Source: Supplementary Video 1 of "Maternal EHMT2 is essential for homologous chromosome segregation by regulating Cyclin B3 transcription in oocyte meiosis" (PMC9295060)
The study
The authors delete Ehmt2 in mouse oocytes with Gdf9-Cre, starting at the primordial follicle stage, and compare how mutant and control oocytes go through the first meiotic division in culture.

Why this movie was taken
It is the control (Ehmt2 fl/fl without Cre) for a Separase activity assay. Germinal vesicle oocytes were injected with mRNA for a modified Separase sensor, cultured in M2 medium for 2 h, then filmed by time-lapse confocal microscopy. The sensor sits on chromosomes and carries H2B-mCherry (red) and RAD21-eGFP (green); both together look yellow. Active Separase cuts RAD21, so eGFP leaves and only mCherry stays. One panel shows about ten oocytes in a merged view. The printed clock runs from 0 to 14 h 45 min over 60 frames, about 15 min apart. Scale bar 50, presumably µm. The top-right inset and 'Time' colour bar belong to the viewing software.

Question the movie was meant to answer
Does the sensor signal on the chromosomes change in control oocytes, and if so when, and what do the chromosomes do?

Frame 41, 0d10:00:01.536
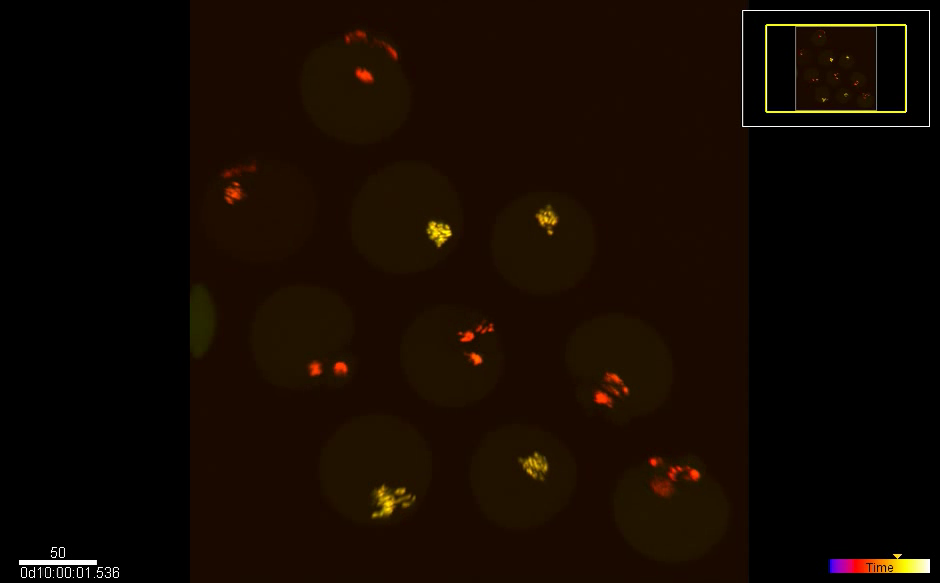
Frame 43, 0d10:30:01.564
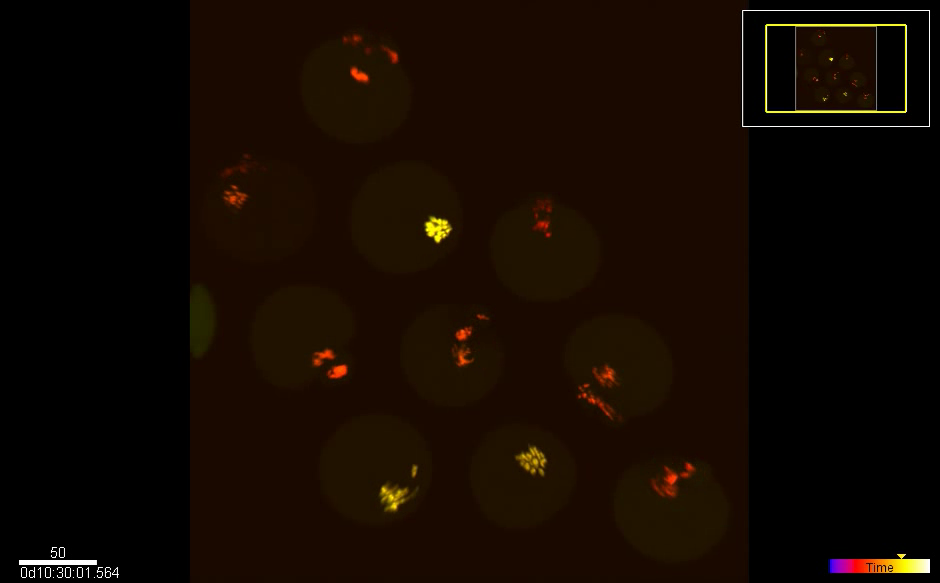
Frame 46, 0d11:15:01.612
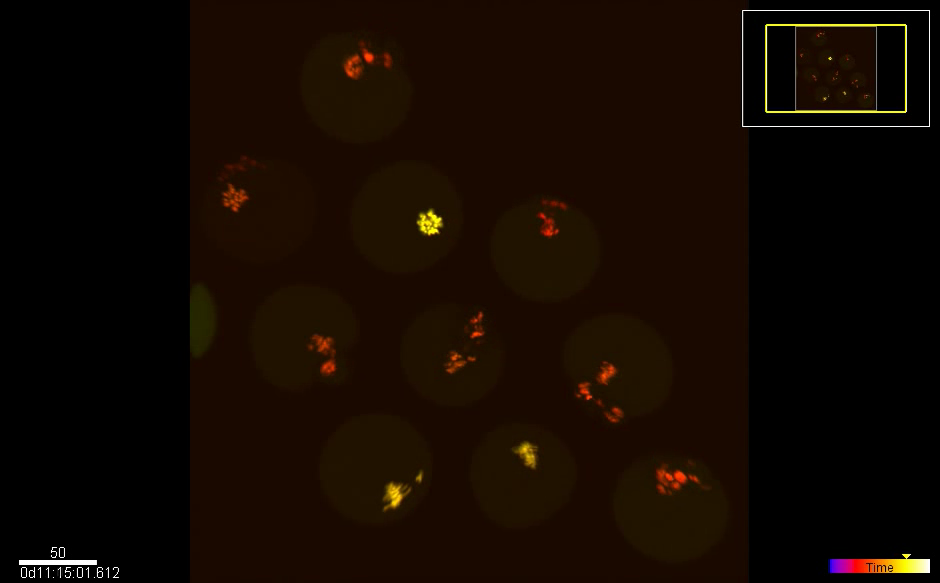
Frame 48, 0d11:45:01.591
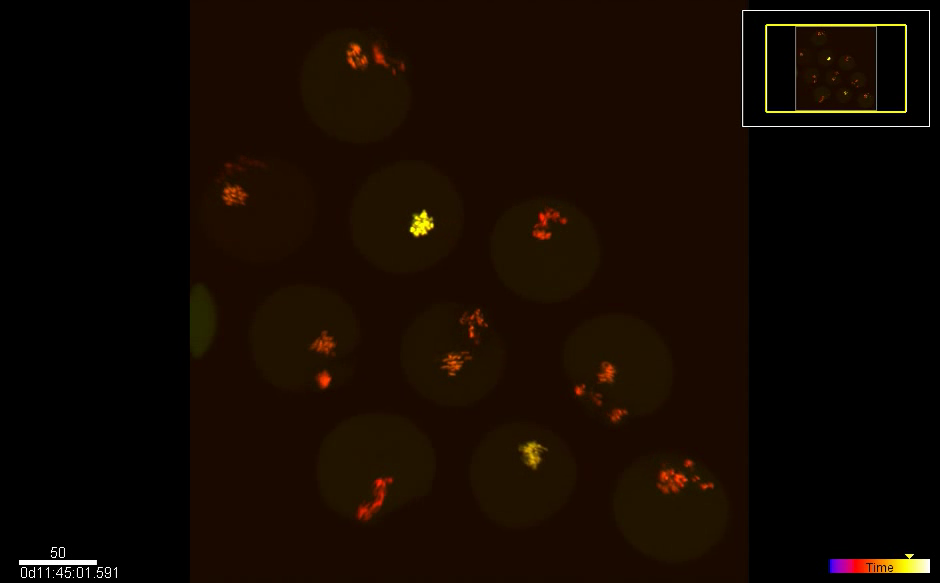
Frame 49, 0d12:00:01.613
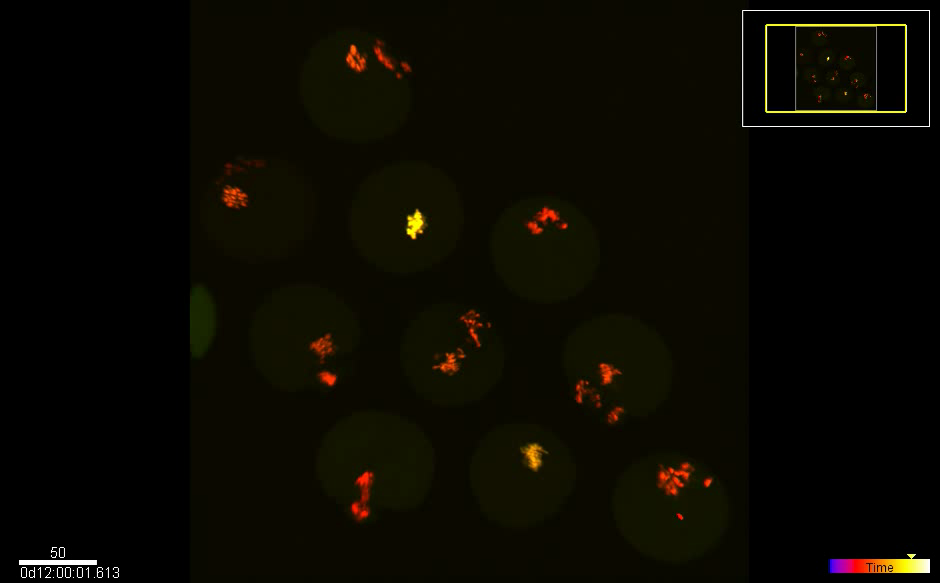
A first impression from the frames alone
The two late dividers, both with a displaced bivalent before anaphase, appear to draw the outer set back into the oocyte. Both oocytes cut the sensor with a bivalent still off the plate. Both then show material between the parting sets: a trailing strand in the seventh and a persistent strand across the cortical notch in the lower left. In both, the outer set reaches the cell edge and is later found inside a rounded outline. The six earlier dividers keep a distinct outer set. Lagging or linked chromosomes blocking abscission is a natural inference. Late anaphase with a mispositioned spindle or weakened cytokinetic machinery is an alternative. If real, a control oocyte can cut Separase substrate fully and still end up with both homolog sets, so sensor loss does not equal successful reduction.

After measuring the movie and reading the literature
One egg may take back its polar body
In a control movie, one of eight dividing mouse eggs parts its chromosomes and starts to pinch off a polar body, then the notch closes and the chromosomes appear to come back together, but a flattened view cannot prove it; a second egg said to do the same probably kept a separate polar body.

No test available here can prove retraction: that needs z-stacks, a membrane marker or chromosome counts. What follows concerns one flattened movie, eight dividing oocytes, and one candidate among them.

The sensor turns chromosomes from yellow to red when Separase acts. The first reader proposed that the two last oocytes to divide drew their outer chromosome sets back in, because bivalents had been off the plate. The basic descriptions hold: each had a chromosome off the plate just before the cut and a strand between parting sets, and each ended with all or nearly all chromosomes inside a round outline. In the lower left oocyte a notch forms at frames 48-51 with an outer clump beyond it; the clump shortens inward over about two hours, the notch closes (solidity 0.968 to 0.990), and a single mass remains.

A round outline is not evidence of retraction. The lower right oocyte, an early divider with a chromosome lagging between its sets, makes a clear bulge and then also looks round, as does the central one.

Sensor colour is a better guide. Some hours after the cut, chromosomes in the oocyte have regained more green than those in polar bodies: 0.41 against 0.22 in the top oocyte, 0.33 against 0.18 in the mid-left. I infer that new sensor is made mainly in the oocyte. By this measure the lower right outer set is still separate (0.34 and 0.21). The upper right late divider shows a smaller split in the same direction (0.31 and 0.23), so its polar body is probably sealed and lies over the oocyte in the image, although its fit is weak and its cap brightens late.

In the lower left oocyte the difference disappears (0.60 at +5 frames, 0.94-1.22 from +8). With the strand and closing notch this favours furrow regression, but only at about even odds: overlap also removes the split, the bright core stays as red as a polar body, and a few edge chromosomes are greener, as expected if a polar body hid the oocyte's own set.

The cause is untested and the counts are against it: four of five oocytes with an off-plate or lagging chromosome keep distinguishable outer sets.

The other movies cannot test repetition. The paper shows one ordinary division in Fig. 3B and I found no mention of the event. The nearest opened paper, PMC12017502, uses a separase biosensor but its passages do not report regression. Failed polar body cytokinesis is a known kind of event; this is one possible new case.

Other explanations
(a) LL polar body sealed but rolled over or under the oocyte, hiding the inner set: about 45%. For: the rounded view misled in lower right; red core with greener edge peaks. Against: gradual inward movement along the strand and no remaining dim bulge.
(b) True retraction in upR: about 20%. For: rounded outline, sets touching at f48-52, bright cap late. Against: persistent colour split.
(c) Displaced bivalent or laggard as cause: about 15%, untested. Counts speak against it: of 5 oocytes with an off-plate or lagging chromosome (LL, upR, mid-left, centre, lower right), 4 keep outer sets distinguishable by position or colour.
(d) Injection, sensor expression or imaging stress weakening late anaphase: cannot be excluded; 2 of 10 oocytes never divide by 14:45.
(e) Display artefact: frame 49 has lost its red background offset, but notch and closing span f48-58, so it does not produce the event.

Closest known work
PMC12017502 (opened, passages read) is nearest: a separase biosensor in mouse meiosis I. Same: assay class and cleavage just before polar body extrusion. Differs: passages found do not report regression or oocyte/polar-body difference in sensor recovery.
PMC3220673 (opened, passages read): a single bivalent in an oocyte half can hold off cyclin B1 degradation; concerns anaphase timing, not abscission.
PMC7341875 (opened; search for regress/retract/collapse gave no relevant passage).
Abstracts only, not opened: PMC10979585 (KIFC3), PMC3878103 (MKlp2 inhibitor), PMC6168559 (post-anaphase spindle migration): perturbations impairing polar body extrusion; PMC10654508: meiotic midbody.
What is left as new: one possible example in a non-mutant oocyte with full sensor loss. Failed polar body cytokinesis itself is general knowledge.

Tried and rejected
Rounded outline as proof of retraction: rejected, since lower right and centre also round up. Sector profiles of cytoplasmic green: polar body zones stay dim in mid-left and right, but upR and top become almost as bright as the oocyte by f57-60, so this does not discriminate; the LL part was cut off in the output. Two-component fits to pixel colour: split clear in top and mid-left, weak in upR (against my reading); the LL fit was cut off, only its histogram was seen, with one broad peak. K-means inner/outer split fails once sets overlap or the outer set is faint (left oocyte). In the first frames after the cut the outer set is sometimes greener than the inner (top, mid-left, centre at +3), so colour is informative only later. A check gave no useful passage.

